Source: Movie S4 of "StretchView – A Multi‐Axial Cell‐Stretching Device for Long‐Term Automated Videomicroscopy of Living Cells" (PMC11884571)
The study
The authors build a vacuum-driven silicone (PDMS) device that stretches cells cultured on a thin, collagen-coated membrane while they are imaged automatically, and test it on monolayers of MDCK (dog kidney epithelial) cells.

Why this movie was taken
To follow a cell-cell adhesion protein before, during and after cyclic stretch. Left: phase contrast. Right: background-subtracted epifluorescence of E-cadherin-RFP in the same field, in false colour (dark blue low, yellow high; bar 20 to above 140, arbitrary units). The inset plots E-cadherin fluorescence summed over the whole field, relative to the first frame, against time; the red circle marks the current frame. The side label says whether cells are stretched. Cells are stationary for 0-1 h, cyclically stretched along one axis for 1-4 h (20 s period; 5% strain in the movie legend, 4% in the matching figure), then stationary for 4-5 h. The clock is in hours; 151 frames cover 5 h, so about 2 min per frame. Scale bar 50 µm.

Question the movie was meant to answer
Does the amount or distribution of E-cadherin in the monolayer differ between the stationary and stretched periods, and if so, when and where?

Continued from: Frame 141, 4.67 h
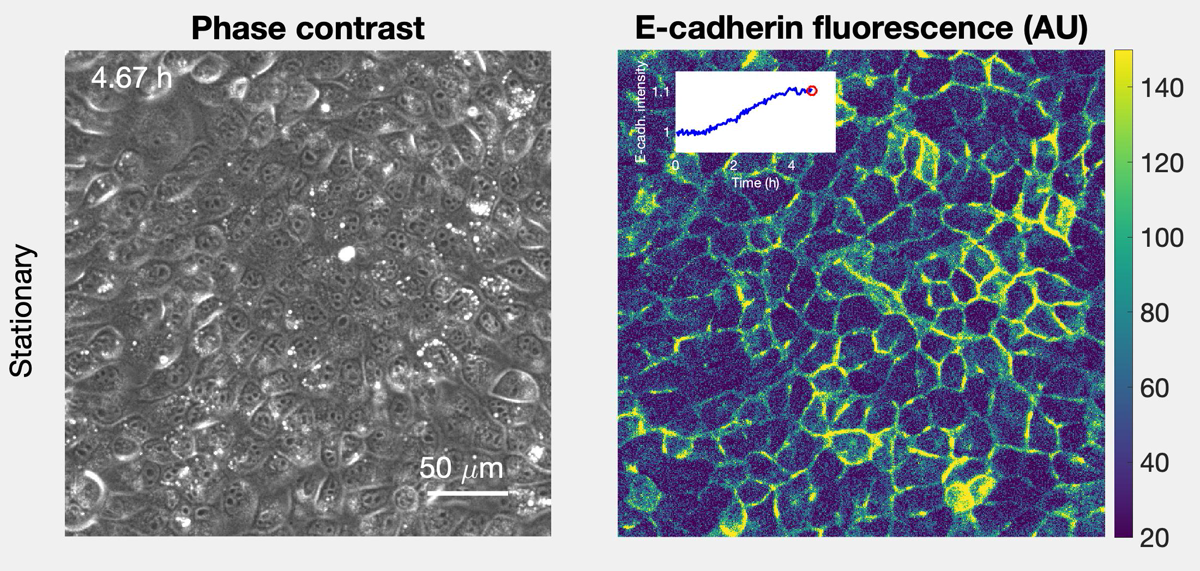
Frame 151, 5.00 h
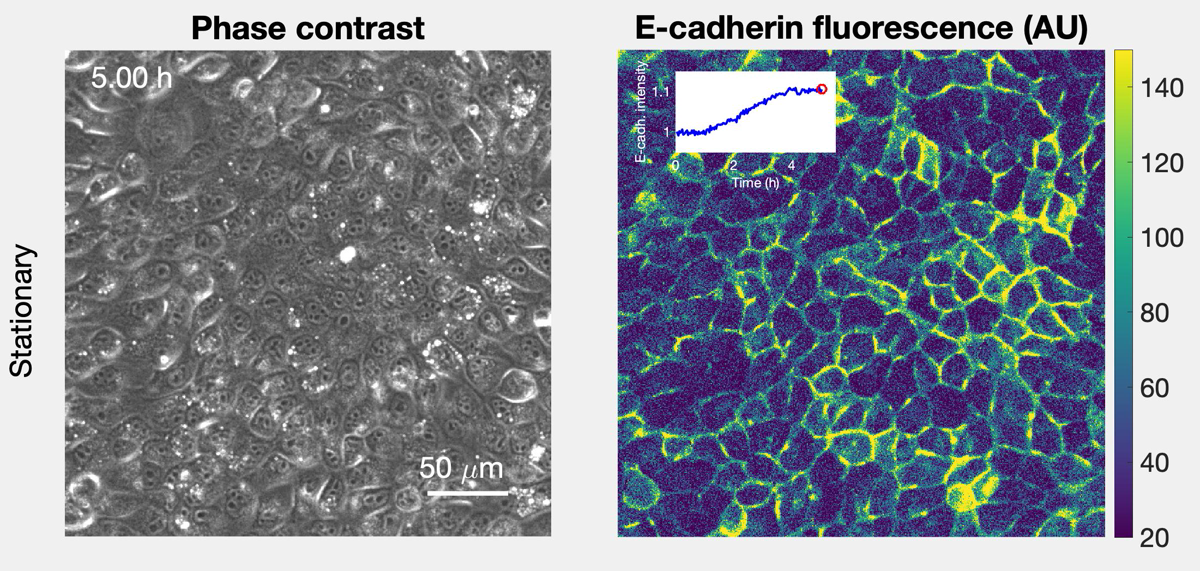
The MDCK sheet ends its recovery hour still holding about a tenth more tagged E-cadherin than at the start, with the summed signal at 1.10-1.11 and no sustained fall. A fast-turnover pool held up only by ongoing cycling should visibly shrink within an hour of the stop. More likely, the drive to accumulate ended with cycling and slow turnover preserved the gain, or stretch left a lasting change.

Contacts keep remodelling without load. Beside the paired bright cells at the upper edge of the strong region, a small compartment closes into a compact patch by about 4.83 h and stays closed, probably as the cell narrows or contacts steepen. Near one margin, a cell draws in and rounds beneath a complete phase-bright rim while its nucleus remains visible. The sheet remains gap-free.

Overall, E-cadherin rises through most of the stretch period, to 3.9 h, and persists afterwards, with brighter borders and local reshuffling but no clear alignment. The study's separate unstretched sheet stays within about one percent for six hours, which supports stretch as the cause, but one field cannot prove it.

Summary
MDCK cells hold their sheet together through E-cadherin, which binds neighbouring cells and, through catenins, connects to contractile actomyosin. Its amount depends on synthesis and degradation, while trafficking and contact remodelling set its location. During the unstretched hour (0-1 h), one cell divides and contacts remodel without gaps, and tagged E-cadherin stays within about one percent of its starting amount. At stretch onset (1.03 h) the sheet shifts about 11 µm with its membrane, but E-cadherin barely changes. It then climbs at about 0.04 per hour, with pauses, to 1.02 by 1.5 h, 1.05 by 2.30 h, 1.07 by 2.93 h and about 1.11 by 3.9 h. During recovery (4-5 h) it holds near 1.10-1.11. Frames taken during cycling show the sheet near its resting length, so they report lasting change, not strain within a cycle. Contacts rearrange throughout, and no gaps open. Slower degradation, added synthesis or both could explain the gain, with some transfer from cell bodies to contacts; the movie shows none of these directly.

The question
Largely answered for amount, partly for place. E-cadherin is flat before stretch (0-1.00 h), rises during it (to about 3.9 h) and stays about a tenth higher afterwards (4.03-5.00 h). The gain is junctional: from 1 to 4 h borders brighten by about 12% on average, a lower bound because the strongest saturate, while cell interiors dim by about 3%. It is not confined to the already strong groups: patches about 50 µm wide change by -9 to +17%, unrelated to starting brightness. No alignment with a common axis appears. In the study's separate unstretched sheet (Movie S3) the total stays within about one percent for 6 h, which supports stretch as the cause. That sheet's borders also brighten by about 4% in 3 h, so slow concentration at contacts occurs without stretch. Causation is not proven by one field each; cells entering at stretch onset, crowding, contact height or focus could contribute.

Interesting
1. The rise nearly stops when cycling stops: about 0.04 per hour during most of stretch, under 0.01 per hour afterwards. I am fairly sure of the change in pace, less sure that the stop caused it. Whether E-cadherin lags stretch onset is unresolved, because the field shifted then. Varying stretch duration, with cycloheximide or lysosome inhibitors, would separate saturation from load dependence and synthesis from degradation.

2. Phase-bright granules become fewer: by about a fifth in the unstretched hour, and by about two fifths overall at 5 h. Cells may be consuming lipid droplets or moving vesicles; since the loss starts before stretch, stretch need not cause it, and phase sharpness falls too, so focus could matter. Confidence in a biological loss is low to moderate; lipid and lysosome dyes in z-stacks, with an unstretched control, would test it.

3. Strong groups persist despite contact remodelling, suggesting inherited differences in tagged-protein expression. I am fairly sure of the persistence, not its cause. Tracking cells, and comparing tagged with total E-cadherin by antibody staining, would show whether high expressors contribute more than their share of the gain.

